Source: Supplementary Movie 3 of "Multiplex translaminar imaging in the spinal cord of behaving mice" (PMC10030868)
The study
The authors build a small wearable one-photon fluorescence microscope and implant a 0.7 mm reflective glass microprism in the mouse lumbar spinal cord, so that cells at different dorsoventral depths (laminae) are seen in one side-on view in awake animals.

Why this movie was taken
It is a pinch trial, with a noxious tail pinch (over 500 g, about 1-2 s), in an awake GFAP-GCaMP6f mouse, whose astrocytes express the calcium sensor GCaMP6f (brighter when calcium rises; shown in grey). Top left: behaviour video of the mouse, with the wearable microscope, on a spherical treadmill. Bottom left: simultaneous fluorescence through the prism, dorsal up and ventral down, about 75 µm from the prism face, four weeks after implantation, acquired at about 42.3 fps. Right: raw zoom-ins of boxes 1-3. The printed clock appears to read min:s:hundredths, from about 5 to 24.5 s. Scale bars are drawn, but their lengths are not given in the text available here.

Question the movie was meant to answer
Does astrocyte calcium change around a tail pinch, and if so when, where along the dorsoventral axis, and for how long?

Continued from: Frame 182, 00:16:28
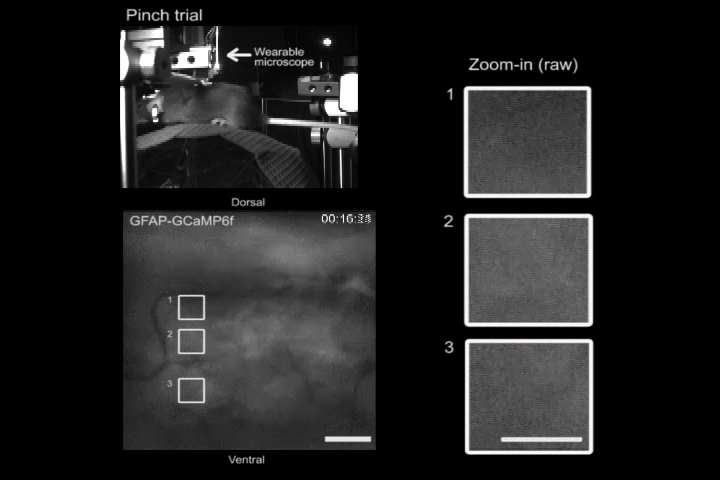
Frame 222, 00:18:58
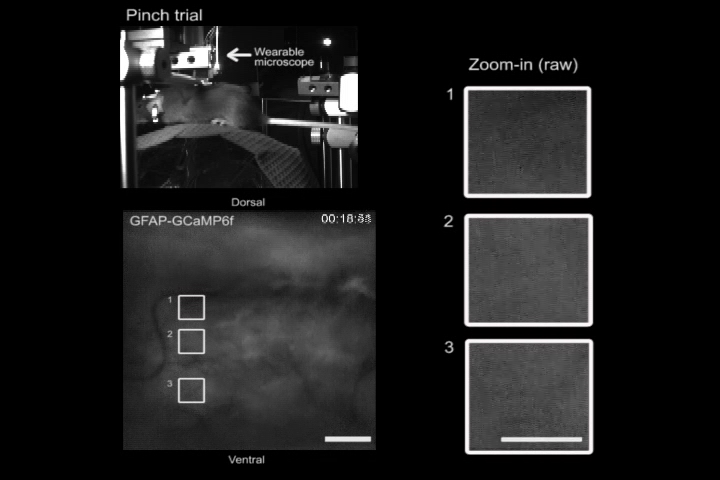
The astrocytes are in a slow tail of recovery, still losing calcium about 8.8 s after the likely start of the pinch and more than 6 s after the peak. Over this 2.5 s the whole cord dims gently, without a new rise or a front moving between laminae. Box 2 fades until it is only slightly brighter than box 3, as it was before the pinch, so its lead during the response came mainly from a larger calcium rise rather than from more GCaMP6f. Box 1 stays darkest, especially dorsally, which is also its resting state.

The boxes now keep only about 5-8% of their peak rise, while the tissue dorsal to the horizontal vessel keeps more, about 14%, and is the slowest part of the field to recover. The intermediate-depth glow weakens but keeps its mottled pattern, with fine dark vessels crossing it more distinctly. Continued SERCA and membrane pumping, with little remaining IP3 production, would explain so gradual a decline, although photobleaching or slow blood-volume changes could add to it. The mouse keeps its hindpaws planted, so no visible movement renews the drive.

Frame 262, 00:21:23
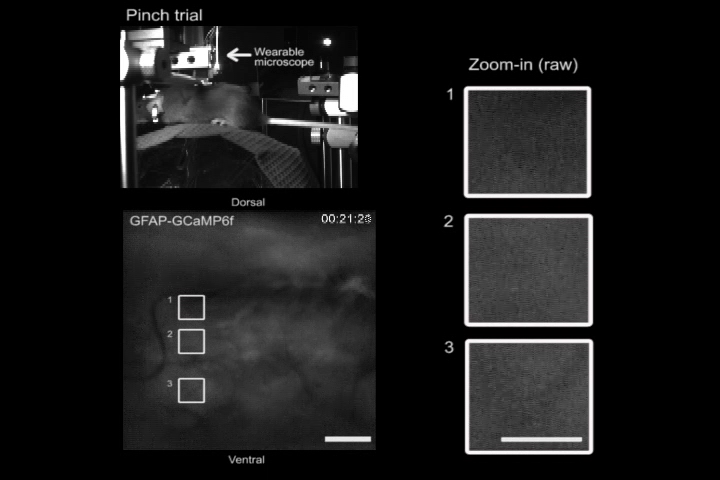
The astrocytes have essentially completed their recovery about 11 s after the likely start of the pinch and 9 s after the peak. Over 2.5 s the cord dims a little further at all levels and then stops: by about 21 s the boxes are within a few percent of their brightness just before the pinch, and their resting order is restored, with box 2 almost level with box 3 and box 1 darkest, especially dorsally. The tissue dorsal to the horizontal vessel is the last to settle. The vessel beside the boxes is still clearly outlined and in place, so defocus does not explain the decline.

The mouse is almost motionless throughout, with its hindpaws planted and its tail holding position, so this is recovery at rest, without a fresh sensory or motor drive. A return to the pre-pinch level, rather than below it, suggests that leak and release are again balanced by SERCA and membrane pumping and that photobleaching over the trial has been small.

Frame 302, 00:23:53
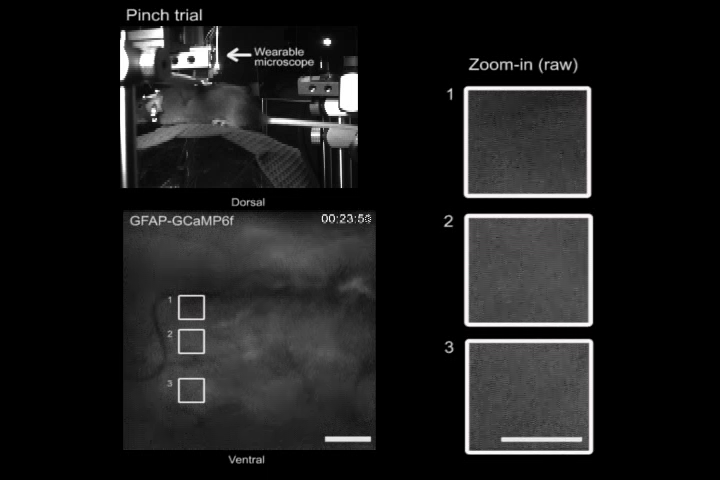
The astrocytes respond again, weakly, after the mouse stirs. From about 21.8 to 22.6 s it shifts its head and forebody, its rump and hindpaws move slightly and the tail dips and returns, without a run and with no instrument near it. Brightness then climbs across the whole cord to a second, small crest at about 23.7 s. The rise is about 12% above the resting level in all three boxes, nearly 20% in the intermediate and deeper tissue away from the boxes and about 11% dorsal to the horizontal vessel, or only a few percent of the pinch-evoked peak. The vessels keep their place, so cord motion is an unlikely cause, though a change in blood volume cannot be excluded.

The deeper tissue is again ahead, starting to brighten by about 22.3-22.5 s, while the most dorsal tissue follows a few tenths of a second later. That repeats the depth order of the large response, in the absence of a pinch. A brief arousal or motor signal, with modest release from IP3-sensitive stores, would explain a graded, delayed response of this kind, although a spontaneous fluctuation that merely coincided with the movement is possible in a single trial. The changed texture in the last frame is compression, not new activity.

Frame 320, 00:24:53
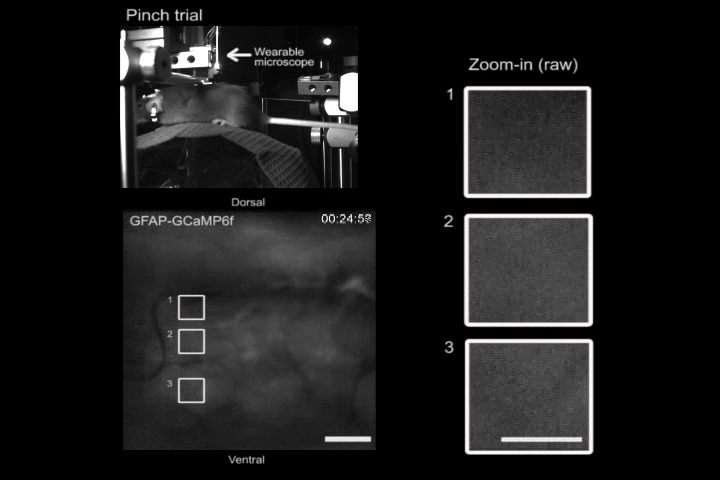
The astrocytes clear the small second calcium rise through the last second of the trial, about 15 s after the likely start of the pinch. The boxes lose about 8-9% and the intermediate and deeper tissue about 11%, so the cord ends close to the pre-pinch level, with box 1 still darkest dorsally and the mottled glow unchanged in pattern. The tissue dorsal to the horizontal vessel falls later and less. The mouse keeps its hindpaws planted and its tail extended, so no new movement renews the drive while pumps remove the calcium.

In this single trial, astrocytes across the imaged dorsoventral range responded together to within a few tenths of a second, deeper cells first. The large rise came after the pinch rather than during the approach, and it far outlasted the stimulus. That fits a shared arousal signal such as noradrenaline acting through Gq and IP3, but running alone evokes large rises in what looks like the same field in the study's run trial, so pain and movement cannot be separated here. One-photon blur also limits claims about how independently each lamina responded.

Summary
Spinal astrocytes convert transmitter signals into slow calcium rises, typically when Gq-coupled receptors generate IP3 and calcium leaves the endoplasmic reticulum. Here, astrocytes showed only slow drifts of up to about 20% before the pinch, including more than two seconds with the forceps around the tail. (The printed clock counts sixtieths of a second after the last colon; times here are in seconds.) The pinch probably tightened from about 10 s; the head moved at 10.2-10.3 s, the treadmill spun from 10.6 s, and the forceps opened at about 10.9 s. A first brightening at 10.75 s was mostly cord motion. A genuine calcium rise probably began near 11.0 s in deeper tissue and was convincing everywhere by 11.3 s, with vessels traceable again. It engaged the whole imaged cord, deeper levels leading more dorsal ones by about 0.2-0.3 s, and peaked at 12.2 s in box 3, 12.3 s in box 2 and 12.5 s in box 1. Half of the rise was gone by about 14.0 s in the boxes, and brightness was near the pre-pinch level by about 21 s, as pumps probably cleared calcium. After a small movement at 21.8-22.6 s, a second rise of about 10-20% followed, peaking near 23.7 s. A shared signal such as noradrenaline fits this pattern, as it does for other noxious stimuli [PMC8108464], but no receptor or transmitter was tested.

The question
Astrocyte calcium rises around the pinch, and the movie answers this clearly for this trial. Timing is mostly answered: the rise is convincing from about 11.3 s and peaks at 12.2-12.6 s depending on depth, but motion hides its true onset. The response spans all three depths, stays above half its peak for about 2.6 s, close to the 2.8 s of coordinated events after hard pinch in an earlier study [PMC4853475], and has mostly subsided within 5 s of the peak, with a tail to about 21 s. Frames at 5.0, 11.5, 13.0, 15.3 and 24.9 s show rest, climb, early decline, partial recovery and near-baseline. Box 2 is strongest in absolute brightness, box 1 in proportion to its resting level. Laminar differences are only partly resolved because one-photon light spreads between depths. In the study's run trial, running alone evokes large rises in what looks like the same field, whereas the earlier dorsal-window study found none with running alone [PMC4853475]; one pinch trial cannot separate pain from arousal or movement.

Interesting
First, deeper astrocytes lead. Rise, peak and early decay all shift later toward the dorsal side, and the small second rise starts in the same order. The lead is not consistent in the run trial, so it is not a fixed optical effect. Deeper cells may receive earlier or stronger motor-related drive. Confidence is moderate to high in the order here, low in its cause. Repeated trials with motion-corrected ΔF/F and lamina markers would test it.

Second, recovery differs with place. Box 1 has the largest proportional rise, about 3.3-fold above rest against 1.7-fold in box 3, and falls slightly faster after its peak, while the tissue dorsal to the horizontal vessel is slowest, with half-recovery only near 14.9 s. A rounded deeper patch that is prominent at 11.5 s fades before the intermediate-depth patches. Local groups may differ in receptor drive or clearance. Confidence is moderate that decay differs, low about mechanism, because vessel shadow and scatter alter the baseline. Cell-resolved imaging with a calcium-insensitive reference, then IP3R2 deletion, could distinguish them.

Third, a small movement without a pinch is followed about a second later by a weak, cord-wide rise. Astrocytes may grade their calcium with arousal or motor drive even 10 s after a large response, so they are not fully refractory. Confidence is high that brightness rose, low to moderate that the movement caused it. Many spontaneous movements of varied size, paired pinches and α1 blockade would test this.

